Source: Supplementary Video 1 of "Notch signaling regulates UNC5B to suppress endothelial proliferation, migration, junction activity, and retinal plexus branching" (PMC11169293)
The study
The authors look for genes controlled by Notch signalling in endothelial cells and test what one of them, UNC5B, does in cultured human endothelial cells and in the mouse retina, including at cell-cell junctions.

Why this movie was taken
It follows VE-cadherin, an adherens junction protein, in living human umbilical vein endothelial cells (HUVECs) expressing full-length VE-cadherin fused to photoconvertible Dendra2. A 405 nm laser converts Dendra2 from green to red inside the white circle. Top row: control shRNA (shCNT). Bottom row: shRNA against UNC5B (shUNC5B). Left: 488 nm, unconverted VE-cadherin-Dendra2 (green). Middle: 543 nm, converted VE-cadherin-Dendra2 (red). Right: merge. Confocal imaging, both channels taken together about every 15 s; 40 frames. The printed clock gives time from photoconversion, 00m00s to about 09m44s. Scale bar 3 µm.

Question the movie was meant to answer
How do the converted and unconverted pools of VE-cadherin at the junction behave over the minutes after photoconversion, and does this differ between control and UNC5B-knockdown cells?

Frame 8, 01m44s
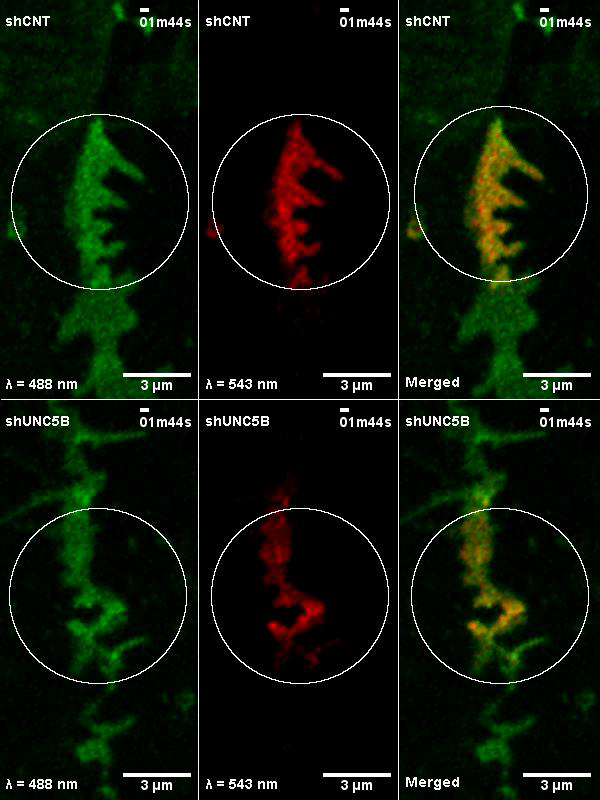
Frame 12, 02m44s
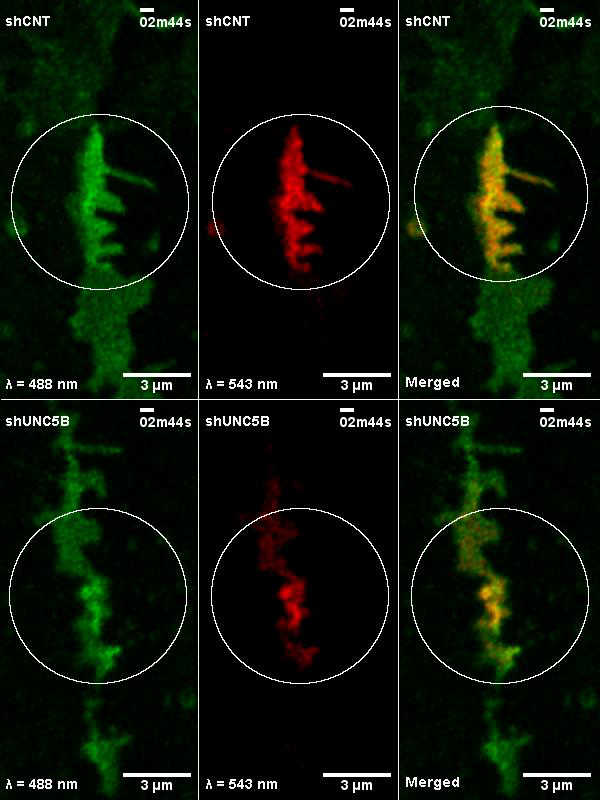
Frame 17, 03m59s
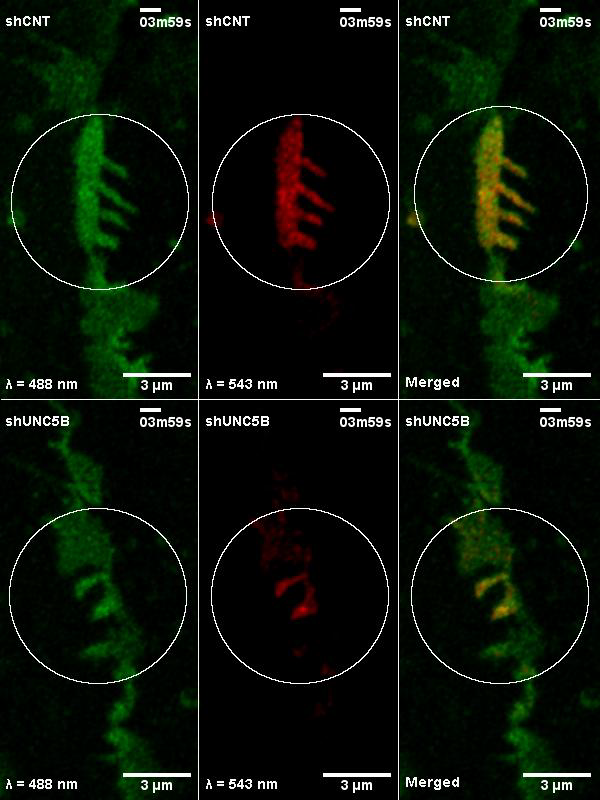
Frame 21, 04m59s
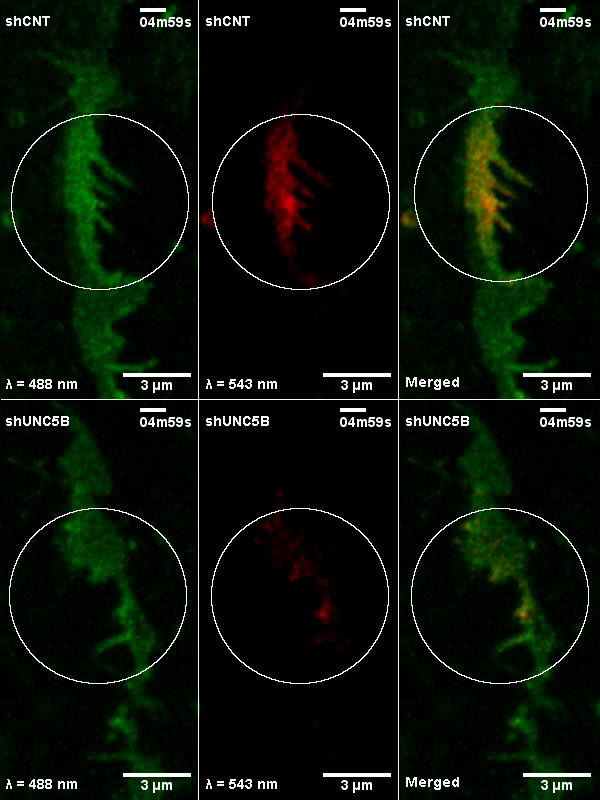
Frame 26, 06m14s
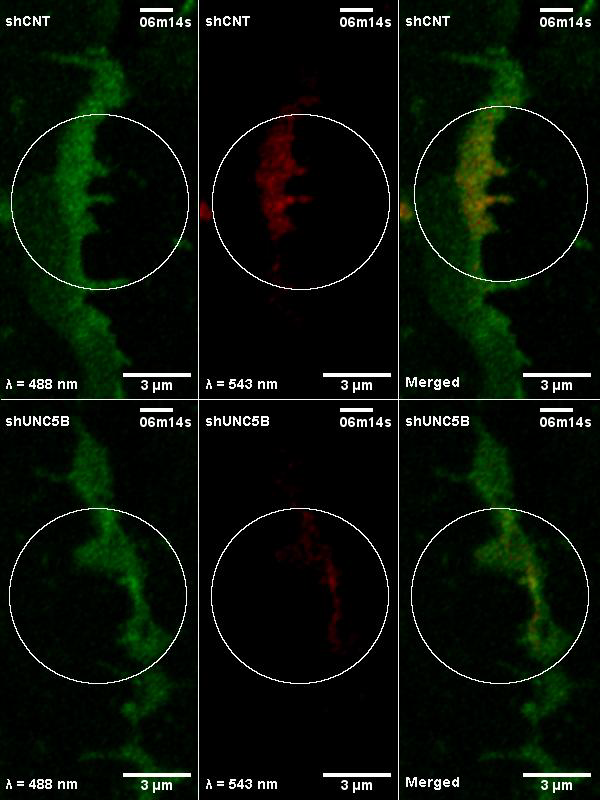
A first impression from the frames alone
A persistent one-sided comb of VE-cadherin fibres resembling polarised cadherin fingers. Seen: teeth roughly a micrometre apart sharpen into slender parallel fibres, carry both VE-cadherin pools, and lengthen and shorten repeatedly. They point to the same side of the contact through the movie, while the sheet spreads on the other side and the contact shifts that way. Known: collectively migrating endothelial cells form engulfed VE-cadherin-rich fingers that project from the rear of a leading cell into the front of its follower. Inference: these fibres could be such fingers. If so, the cell on the fibre side is the follower and the sheet may be its front advancing under or over the leader. Simple retraction fibres pulled by actomyosin are the main alternative.

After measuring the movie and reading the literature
One-sided VE-cadherin comb: known cadherin fingers, probably
At the one control contact filmed, a row of slender adhesion-protein fibres stays on one side for all ten minutes and resembles the already described cadherin fingers between leading and following endothelial cells, but the movie cannot show which cell makes them.

The comb is real, at one contact. In the control cells, bright VE-cadherin teeth about 1.1 µm apart stand on the right of the contact. Thin-structure signal favours the right in 40 of 40 frames, under all 18 filter settings and after correcting for brightness. The same filter finds left-pointing fibres in the knockdown row, so it is not blind to that side. The teeth start as broad triangles in frame 1, earlier than the first reader said, thin into fibres reaching typically 1.3 and at most 2.4 µm, and lengthen and shorten. The comb persists, but several teeth converge at four to five minutes and about three continue.

Both protein pools enter the fibres, with the converted pool slightly poorer there than in the spine and almost absent from a fibre at the edge of the converted zone. The fibres are not a store of old protein.

The decisive tests, engulfment, membrane ownership and migration direction, could not be run. The available test was mixed. The control contact is still or drifts slightly right for over four minutes while the comb already points right; only then does it move 0.74 µm left as the left sheet widens. In the knockdown, fibres first point right while the contact moves right, then trail on the left as it sweeps further right. Side and velocity correlated weakly and inconsistently.

The best published match is the asymmetric adherens junction, or cadherin finger: a VE-cadherin tube extending from a leading cell into its follower and wrapped by the follower's lamellae. Unequally pulled junctions move towards the pulling cell with a trailing end. If so, the right-hand cell is the follower; this is inference. The main rival has visible support: below the circle a sheet withdraws and leaves single fibres, as when VE-cadherin plaques retract, and this may also be how fingers arise. Retraction fibres fit less well, because fibres regrow and the longest tip moves with the contact rather than staying behind, though that track is weak.

The source paper's text and legends report only the rate at which converted VE-cadherin is lost. The supplementary stills of this experiment could not be opened in two attempts, nor could the 2016 paper naming the fingers. I judge this a known kind of structure, unremarked in the text. The one lead, that the control contact kept its side while the UNC5B-depleted one switched, rests on one contact each.

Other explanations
1) JAIL/plaque remnants: a lamellipodial overlap makes a VE-cadherin plaque that clusters as it retracts (published). For: below the circle, frames 13-25, a sheet is notched and withdraws, leaving single bright fibres on the right (read by eye); early teeth are broad triangles. Against: inside the circle teeth re-extend without a right-hand sheet. Probability 0.27 as sole account; may also be how fingers form. 
2) Plain retraction fibres or actomyosin-pulled bars without engulfment. For: late fibres trail the moving contact; VE-cadherin alone looks the same. Against: repeated regrowth; and the longest fibre's tip is not left behind: over frames 18-29 it moved 1.1 µm left while the ridge moved 0.7 µm left (the longest fibre changes identity, so weak). Probability 0.1. 
3) Artefact (overlay, 405 nm damage, bleaching, drift): teeth are present in frame 1 with almost no converted signal, and fibres occur outside the circle. Under 0.03; photodamage as a modifier is not excluded.

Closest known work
Nearest opened: PMC13404086 (passages): AAJs or 'cadherin fingers', tubular VE-cadherin extensions from leader into follower, fully engulfed by basal and apical lamellae, lengthening, shortening or static. Same class and dynamics; differs by EM proof and known migration direction. It cites Hayer 2016, PMC6159904, which I tried but is not in the open collection, so not read. PMC4947187 (opened): FAJs move towards the pulling cell, about 0.3 µm/min, with a trailing end; alpha-catenin-Dendra2 converted at the front moves to the trailing end; nearest photoconversion precedent, different protein. PMC8110786 (opened): asymmetric AJ length and lifetime in migrating HUVECs. PMC5738342, PMC7815704 (opened): JAIL, plaques and interrupted VE-cadherin. PMC6119192 (opened): junction-based lamellipodia in zebrafish. PMC8265563 (opened): no match for finger. Left as new: nothing established; only the single-contact difference in side-keeping between control and knockdown.

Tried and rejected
Opening-based tooth segmentation missed visible teeth and was discarded. Fibre side vs local contact velocity: mixed, non-independent, not offered as a rule. Landmark drift tracking worked only for frames 2-14. Longest-tip tracking jumps between fibres, weak evidence only; tip steps did not correlate with ridge steps (rho 0.22, p=0.18). That teeth store old protein was rejected: they are, if anything, slightly poorer in converted red than the spine.

